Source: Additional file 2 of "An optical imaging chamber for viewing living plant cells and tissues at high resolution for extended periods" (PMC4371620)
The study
The authors design a microscope chamber for living plant material. Fresh medium is perfused through it, and a mesh holds the sample close to the cover glass, out of the direct flow. They test it with Arabidopsis cultured cells, seedlings, leaves and roots.

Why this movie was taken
It is part of the test of the chamber with a high-resolution objective (63x/1.4 oil). A single Arabidopsis suspension-culture cell, from a line derived from Col-0 root explants, expresses alpha-tubulin 6 fused to GFP under the 35S promoter; the signal (shown in grey) reports tubulin and microtubules. The cell is perfused with MS medium containing 1% sucrose at 3 ml/h, with no drug treatment described. Confocal z stacks (1 µm spacing) were taken every 5 min for about 4 h; the matching figure shows summation projections. Frames were aligned by software, so some drift may have been removed. One panel; the printed clock runs from 0 to 235 min. Scale bar 10 µm.

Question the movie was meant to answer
What can be seen of the cell's microtubules at this resolution, and how does their arrangement change, if at all, over the recording?

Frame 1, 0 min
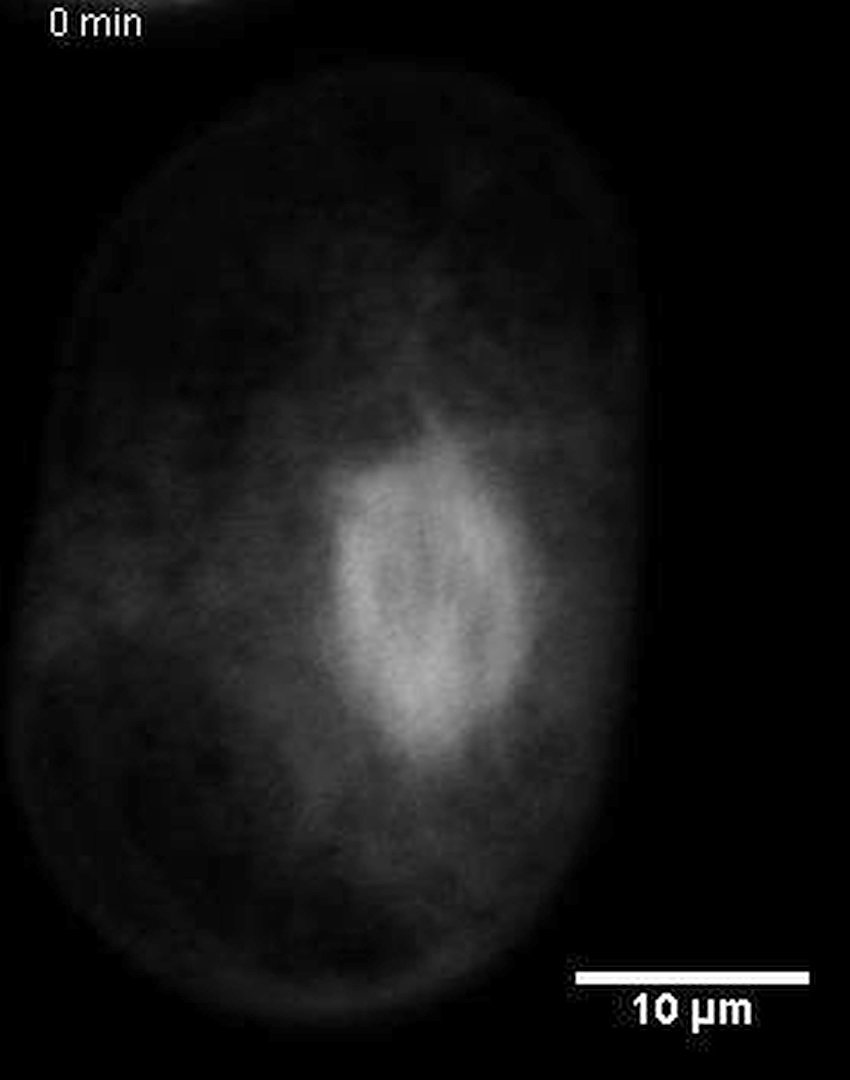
This cell is already committed to division at clock 0: its tubulin is concentrated in a lens about 14 µm long and 8 µm wide, tapering toward both ends along the cell's long axis, as expected of a mitotic spindle or the prospindle that forms around a prophase nucleus. Plant cells have no centrosomes; their microtubules nucleate from γ-tubulin complexes on the cortex, the nuclear envelope and existing microtubules, so one tubulin pool can be rebuilt into successive arrays. In other dividing plant cells, the cortical array narrows to a preprophase band, the spindle separates the chromosomes, and a phragmoplast then guides vesicles that build the cell plate.

GFP-TUA6 marks both polymer and free subunits, so the faint haze around the lens is probably soluble tubulin in cytoplasm, and the darker regions toward the cell ends are probably vacuole. The interior of the lens is somewhat dimmer, with faint lengthwise streaks, which could mean microtubules ensheathing a nucleus or fibres flanking unlabelled chromosomes. Without a DNA marker, and with depth summed, I cannot separate late prophase from an early spindle. No preprophase band or dense cortical array is evident. The recording tests whether the perfused cell can carry its microtubules onward from here.

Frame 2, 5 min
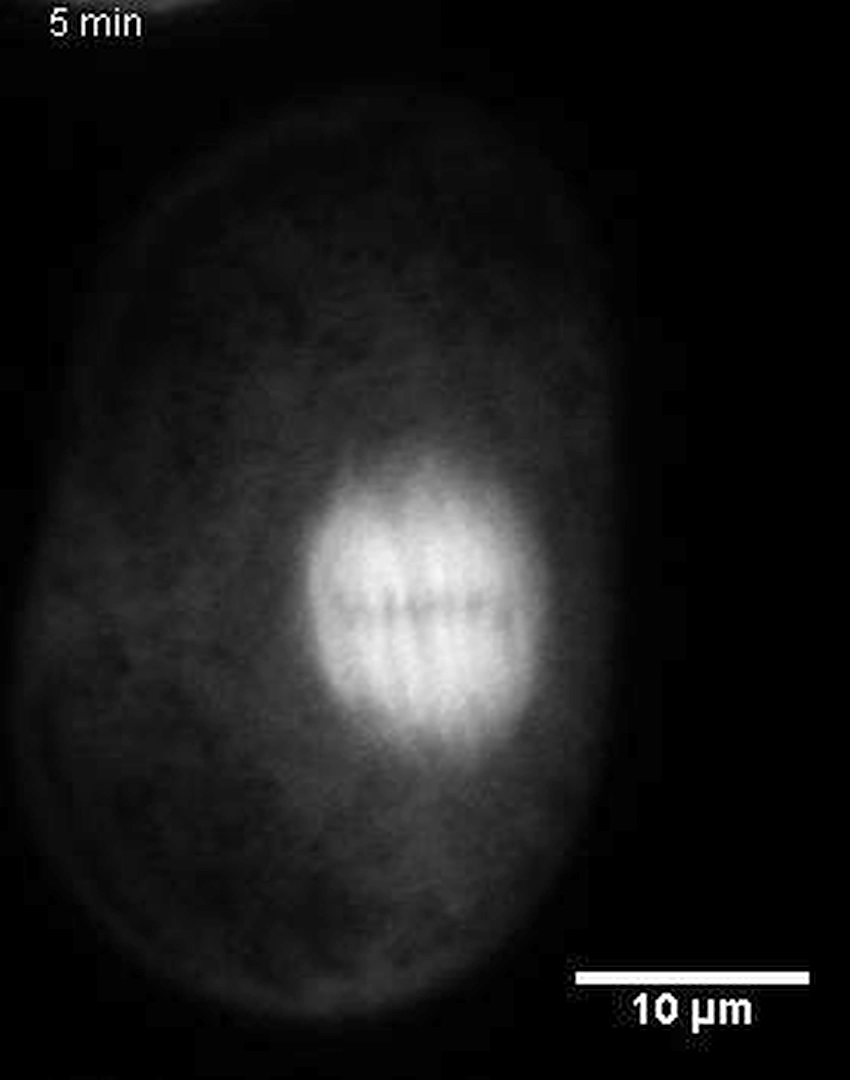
The cell has rapidly built a dense bipolar spindle, most likely at or near metaphase. The dim-centred lens has become a brighter, fuller barrel, about 10 µm wide and 12-13 µm long, with bundles running lengthwise on both sides of a thin, broken dark line across its middle. That line is probably the chromosome plate, where unlabelled chromatin excludes tubulin, and the bundles ending on it are probably kinetochore fibres. The broad ends fit a spindle without centrosomes to focus the poles.

The brighter barrel suggests that tubulin from the soluble pool has polymerised here, with nucleation on existing microtubules amplifying the array; chromosomes would have congressed at the same time. This makes the clock 0 array a late prospindle or early spindle, although nuclear envelope breakdown itself cannot be timed. An early phragmoplast also has a dark midline, but reaching it would require completing anaphase within 5 min, so I favour metaphase; chromosome separation should decide.

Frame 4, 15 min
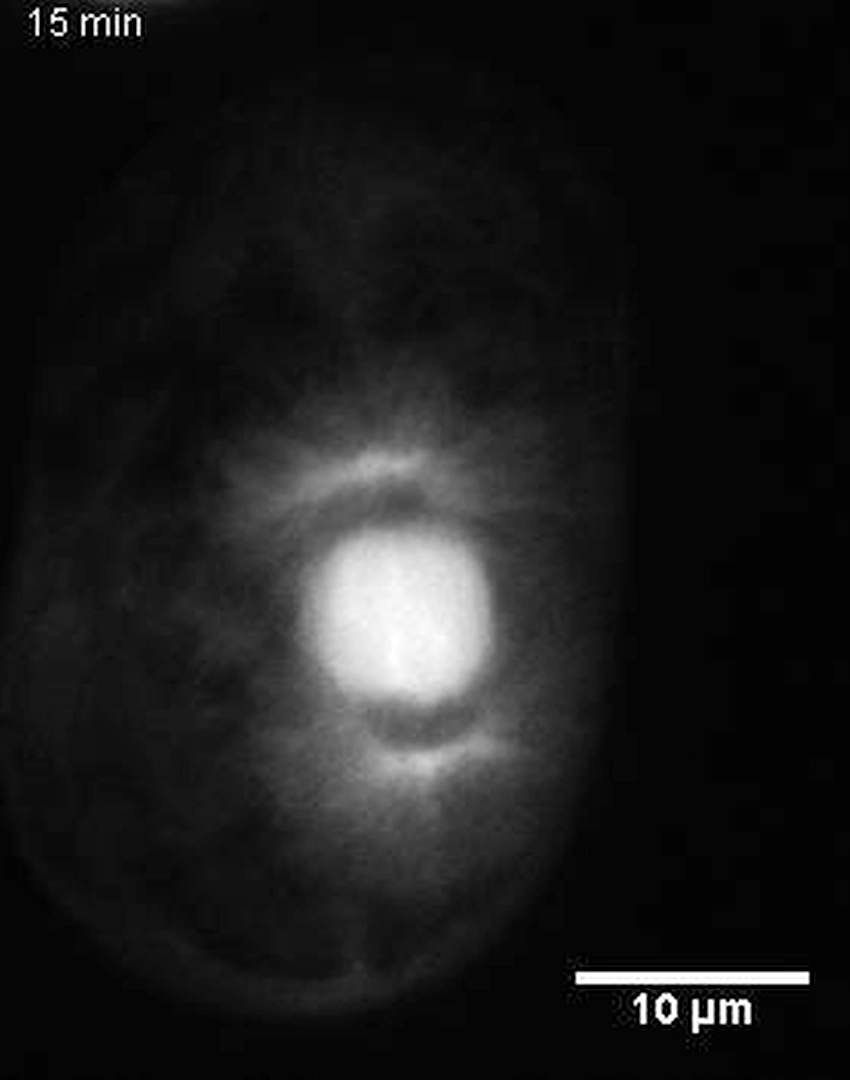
The cell has completed chromosome separation and is converting its spindle into an early phragmoplast, which supports the metaphase reading at 5 min. By 10 min the thin plate line had given way to a broader, dimmer, streaked midzone between bright polar halves, probably early anaphase, with kinetochore fibres shortening poleward. Now two tubulin-poor crescents, almost certainly the daughter chromosome masses, lie about 9-10 µm apart. If both sets moved equally from the plate, each averaged at least 0.5 µm/min.

Between them, microtubules form a compact, very bright barrel about 7.5 µm across, probably from retained interzonal fibres plus new nucleation, with tubulin recycled from the shortening kinetochore fibres. No dark midline is resolved, so overlapping microtubules or depth summation may hide the division plane; a cell plate cannot be inferred yet. Tubulin also caps the polar side of each crescent and radiates outward, probably new microtubules nucleating around the reforming nuclei.

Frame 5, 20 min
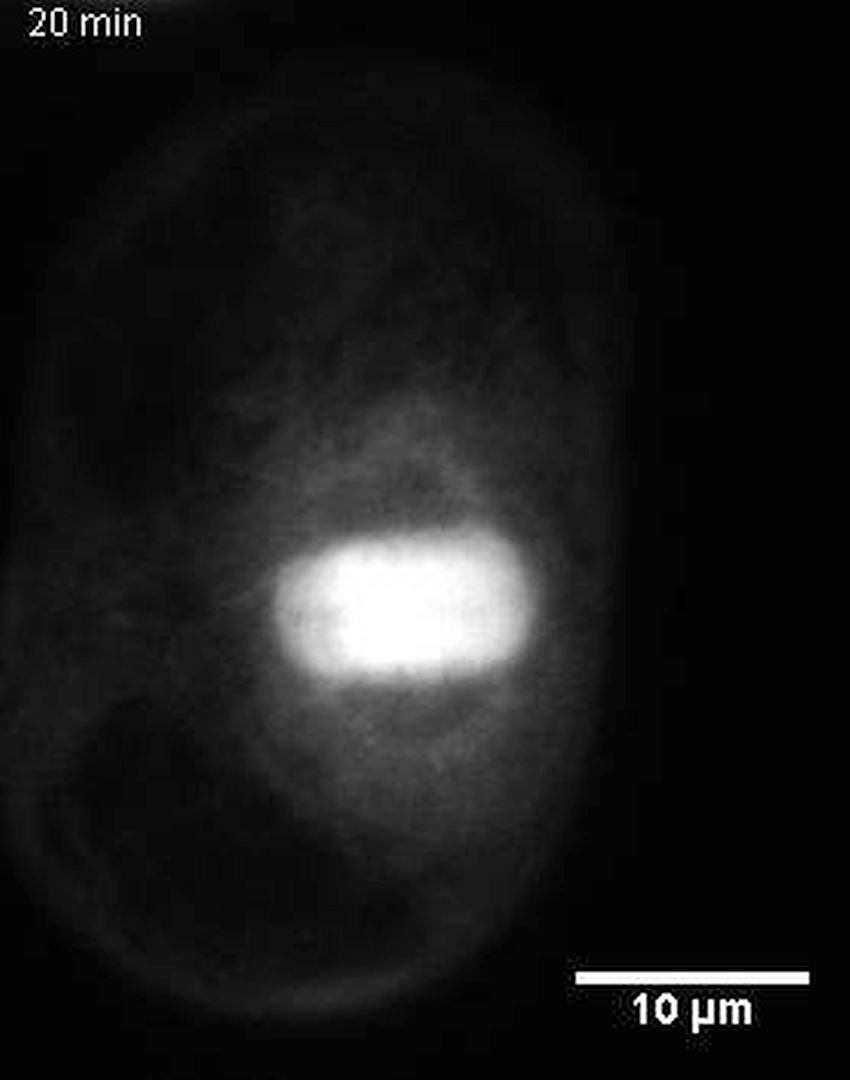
The cell has shaped its interzonal microtubules into a phragmoplast and begun expanding it toward the side walls. In 5 min the barrel has widened from about 8 to 11 µm and shortened from about 7.6 to 6.5 µm. Each flank has advanced roughly 1.5 µm, or 0.3 µm/min, probably as new microtubules nucleate at the rim. Shortening probably reflects trimming of the ends nearest the nuclei, which would concentrate microtubules around the division plane.

Meanwhile the polar caps and their radiating fibres have largely faded, while the cortical rim has not dimmed, so this is probably real disassembly, with tubulin passing to the brighter phragmoplast. The dim daughter chromosome regions have lost contrast but moved no farther apart, so separation was essentially complete by 15 min.

The phragmoplast is off-centre, about 4 µm from one side wall and 11-12 µm from the other, so the near wall should be reached first. Saturation in its core would hide a midline or early central clearing, so a cell plate remains inferred.

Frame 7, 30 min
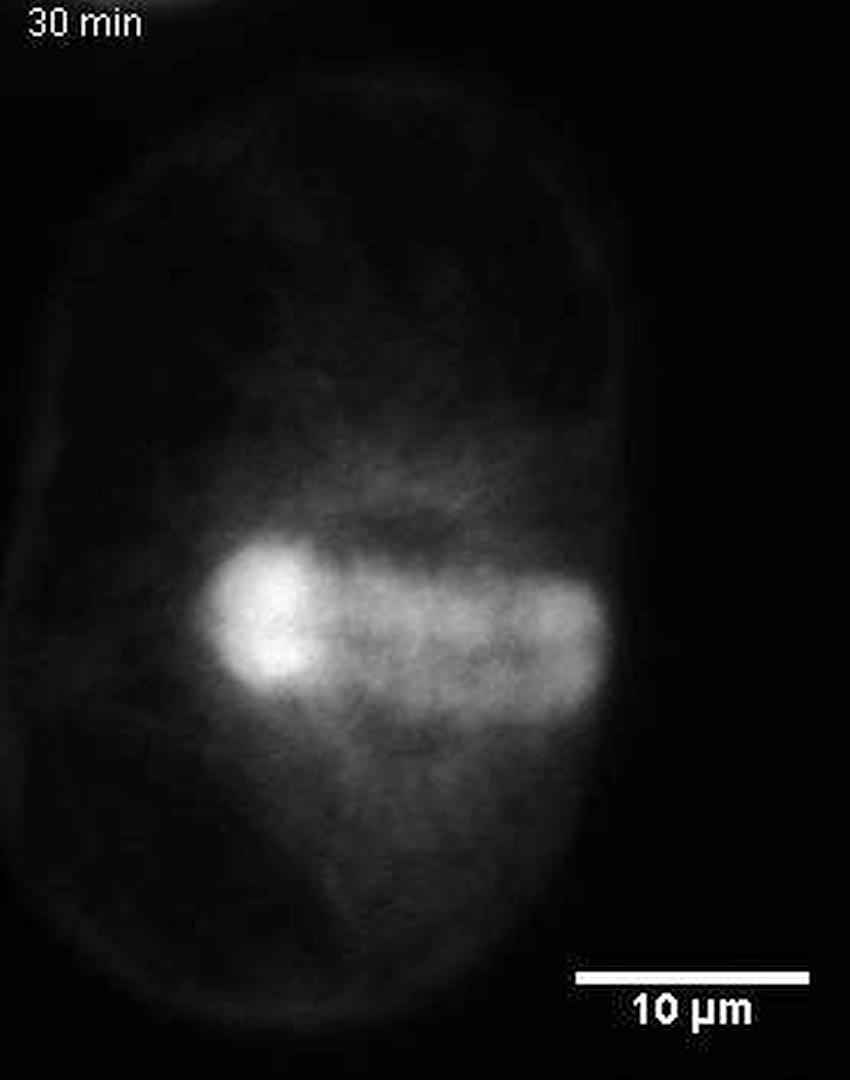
The phragmoplast has turned strongly asymmetric: it reached the nearer side wall, as predicted, and now concentrates its microtubules at the edge facing the far wall. Its span grew from about 11 to 17.5 µm, unevenly: the near flank advanced about 2.3 µm in the first 5 min, then slowed at the wall, while the far flank advanced about 0.6 µm, then 2.4 µm. Roughly 8 µm remains on that side.

Behind the edges, microtubules have thinned, first on the near side and then through the centre, leaving a dim, streaked band and a bright lobe about 5 µm wide at the far edge. Bleaching would not spare that lobe, so this is probably local disassembly, with tubulin reused there. In other plant cells, microtubules depolymerise where the cell plate matures and nucleate at the growing rim; a plate is therefore likely here, though unlabelled. The remaining band may include the ring's front and back rims, summed through depth.

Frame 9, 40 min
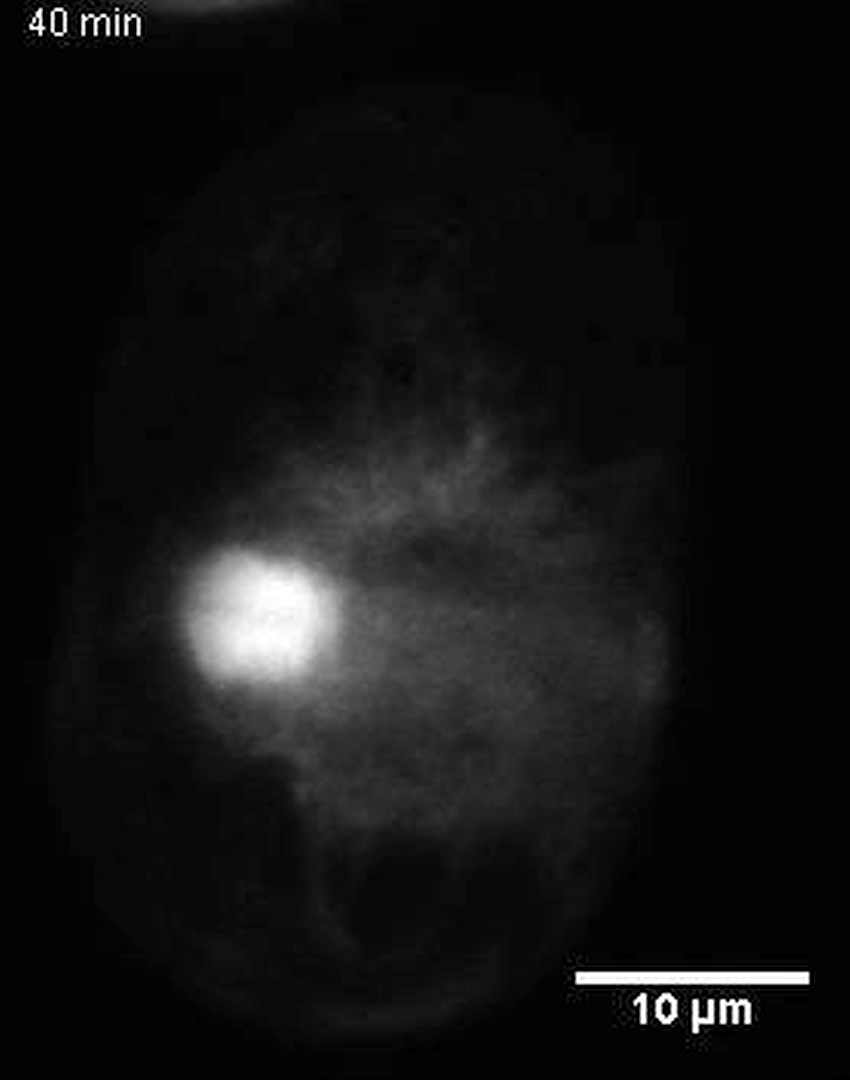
The cell is finishing cytokinesis by polarised expansion: its phragmoplast is now almost entirely a compact cluster of microtubules, about 7 µm across, travelling toward the far wall. Measured against the near wall, because the whole cell shifted about 2 µm, the leading edge advanced roughly 3 µm in 10 min (about 0.3 µm/min), leaving some 5 µm to cross. The trailing edge followed, which fits nucleation at the front with disassembly behind.

The band behind it broke into patches by 35 min and has now dropped to near cytoplasmic haze, with only a faint trace at the near wall. If that band included front and back rims, they have probably reached the wall and disassembled there; the plate may already be attached on that side, but it is unlabelled.

Fine fibres now radiate from around the darker daughter nucleus region, most clearly in the upper daughter. Released tubulin probably feeds new nucleation on its nuclear envelope, beginning the return to interphase arrays.

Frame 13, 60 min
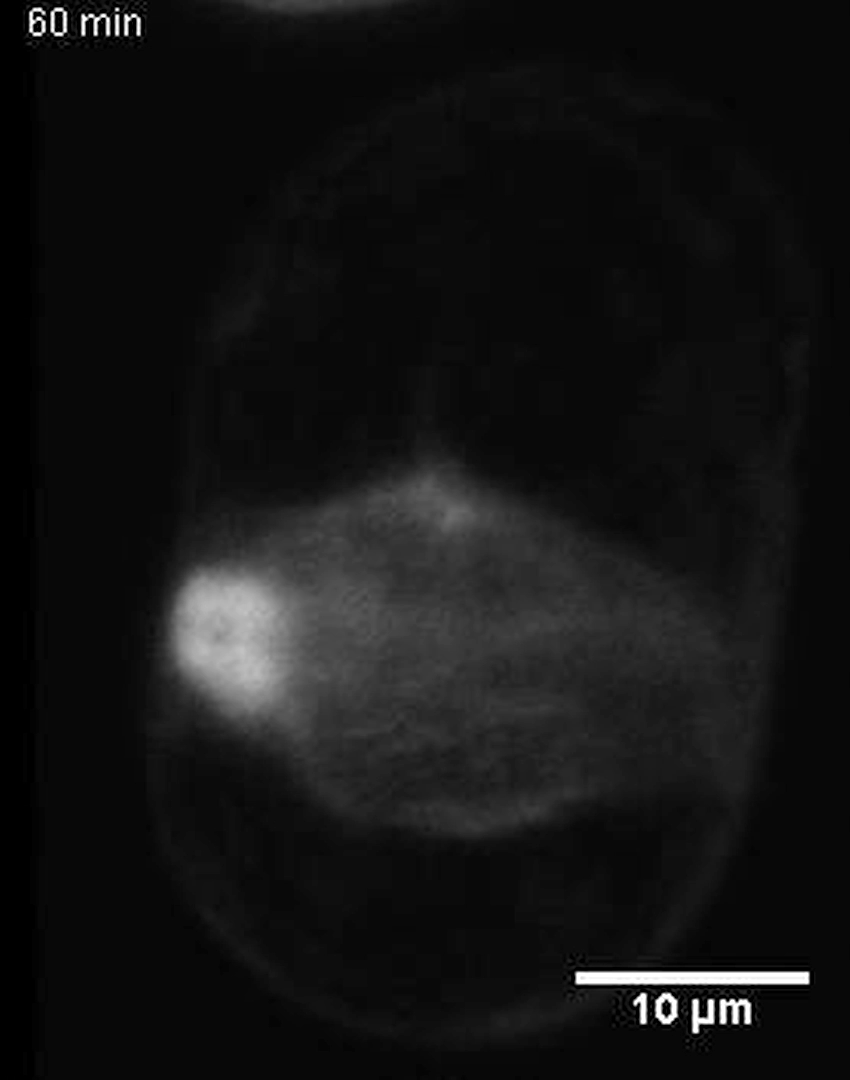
The cell has carried its phragmoplast across to the far wall, so cytokinesis is in its last step. The leading edge closed the remaining 5 µm at about 0.25 µm/min relative to the walls, slightly slower than before, and meets the cortex between 55 and 60 min.

Its rear did not simply follow: the array stretched to about 9 µm by 50 min and hollowed in the middle, then its trailing half dimmed, leaving a faint outline, and was gone by 60 min. About 5 µm of microtubules remain at the wall, dimmer overall. Growth thus probably continued at the front while disassembly behind came in a burst, perhaps as that stretch of plate matured. Plate fusion with the wall cannot be seen.

Around the daughter nuclei, the radiating fibres have given way to tubulin-rich arcs where cytoplasm meets the probable vacuoles, plus fine streaks in the lower daughter. These are probably perinuclear and cortical microtubules reforming, though soluble tubulin in thin cytoplasm could contribute.

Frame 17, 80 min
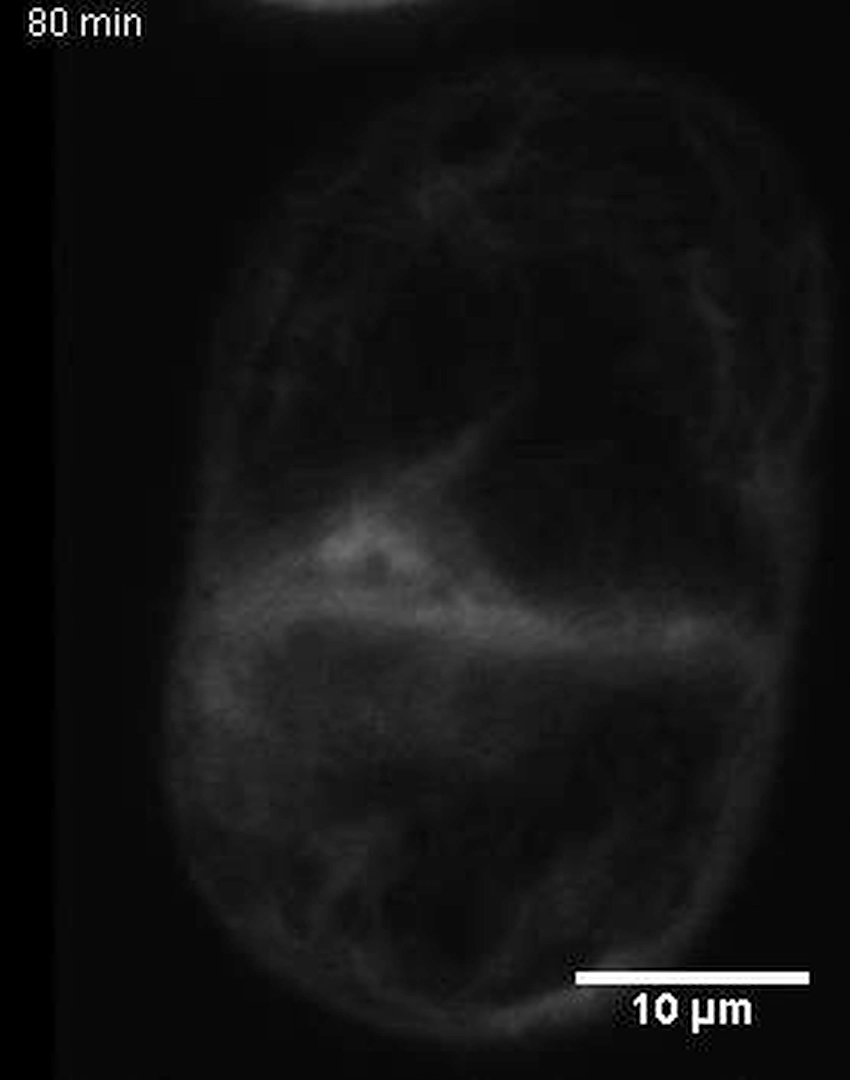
The cell has dismantled its phragmoplast, and the two daughters are rebuilding interphase microtubules. The remnant at the far wall lost its trailing side by 65 min, shrank to a dim cap about 2 µm wide at 70 min, and was gone by 75 min. Haze through the central cytoplasm was strongest around 70 min, as expected if the last phragmoplast polymer released free tubulin.

That tubulin then spreads with the cytoplasm. The central mass thins, and by 80 min fine, crooked fibres and streaks line the cortex, clearest in the upper daughter; these are probably early cortical microtubules, some perhaps in cytoplasmic strands. A wall-to-wall band now separates the daughters, probably cytoplasm and new microtubules lining both faces of the unlabelled cross wall, and indirect support for completed cytokinesis.

The lower daughter's arc disappeared as its vacuole boundary shifted, so it was more likely cytoplasm edging the vacuole than a lasting perinuclear array. The tubulin-rich patch and strand in the upper daughter may mark its nucleus-associated cytoplasm.

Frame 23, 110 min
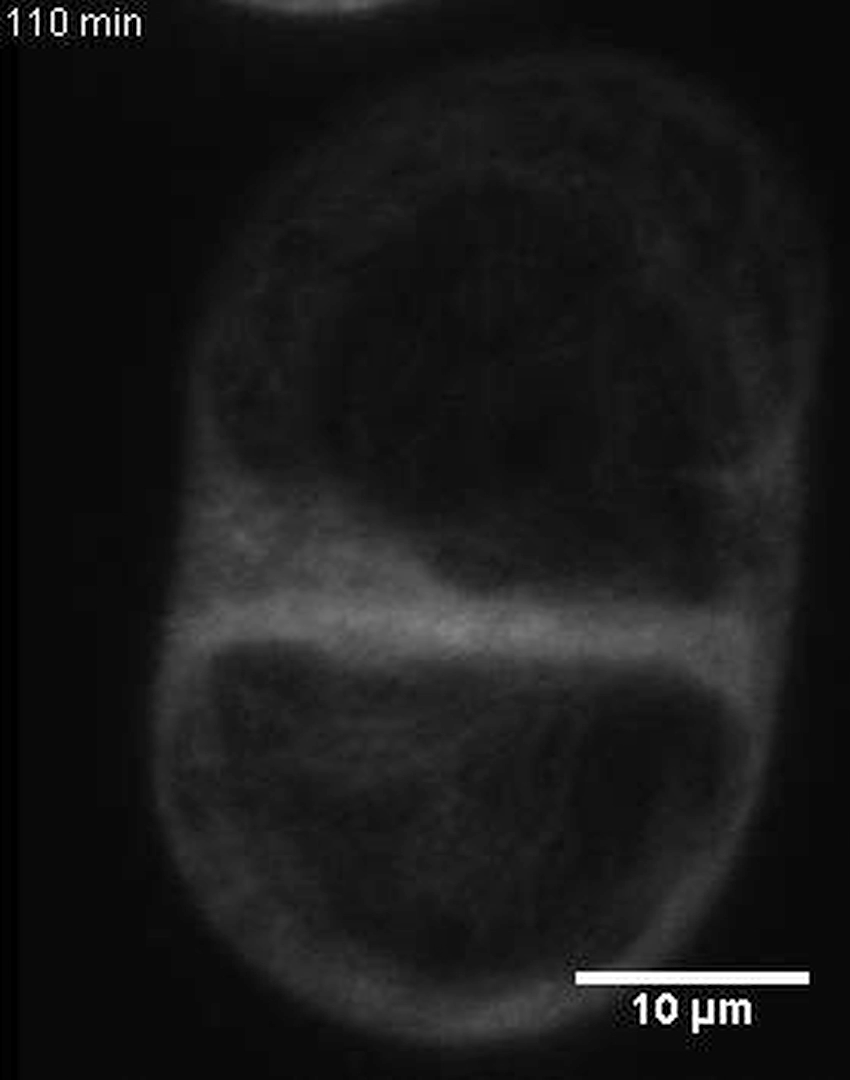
The daughters have moved from dismantling the division machinery to settling into interphase, with cytoplasm and probably new microtubules gathered along their shared boundary. The band there became brighter, straighter and more even, and by 110 min it spans wall to wall, about 2.5-3 µm thick, flaring where it meets the side walls. This strengthens the case for completed cytokinesis, though the wall is unlabelled. Viewed edge-on and summed through depth, both daughters' cortical layers add together, so its brightness need not mean dense polymer.

The thicker strands crossing the lower daughter changed or vanished between 5-min frames, fitting mobile cytoplasm between vacuole lobes rather than stable bundles. Dark, probably vacuolar regions now have smoother outlines, with cytoplasm pressed around them. Faint, curved fibres cross the lower daughter, probably a sparse cortical array. The fine texture there leans toward the parent cell's long axis, although the edges of vacuole lobes may add to that bias.

The upper daughter's patch stayed beside the cross wall but spread into a wedge. Its brief ring, about 2-3 µm wide, looks too small and unstable to outline a nucleus; the nucleus may still lie in that cytoplasm.

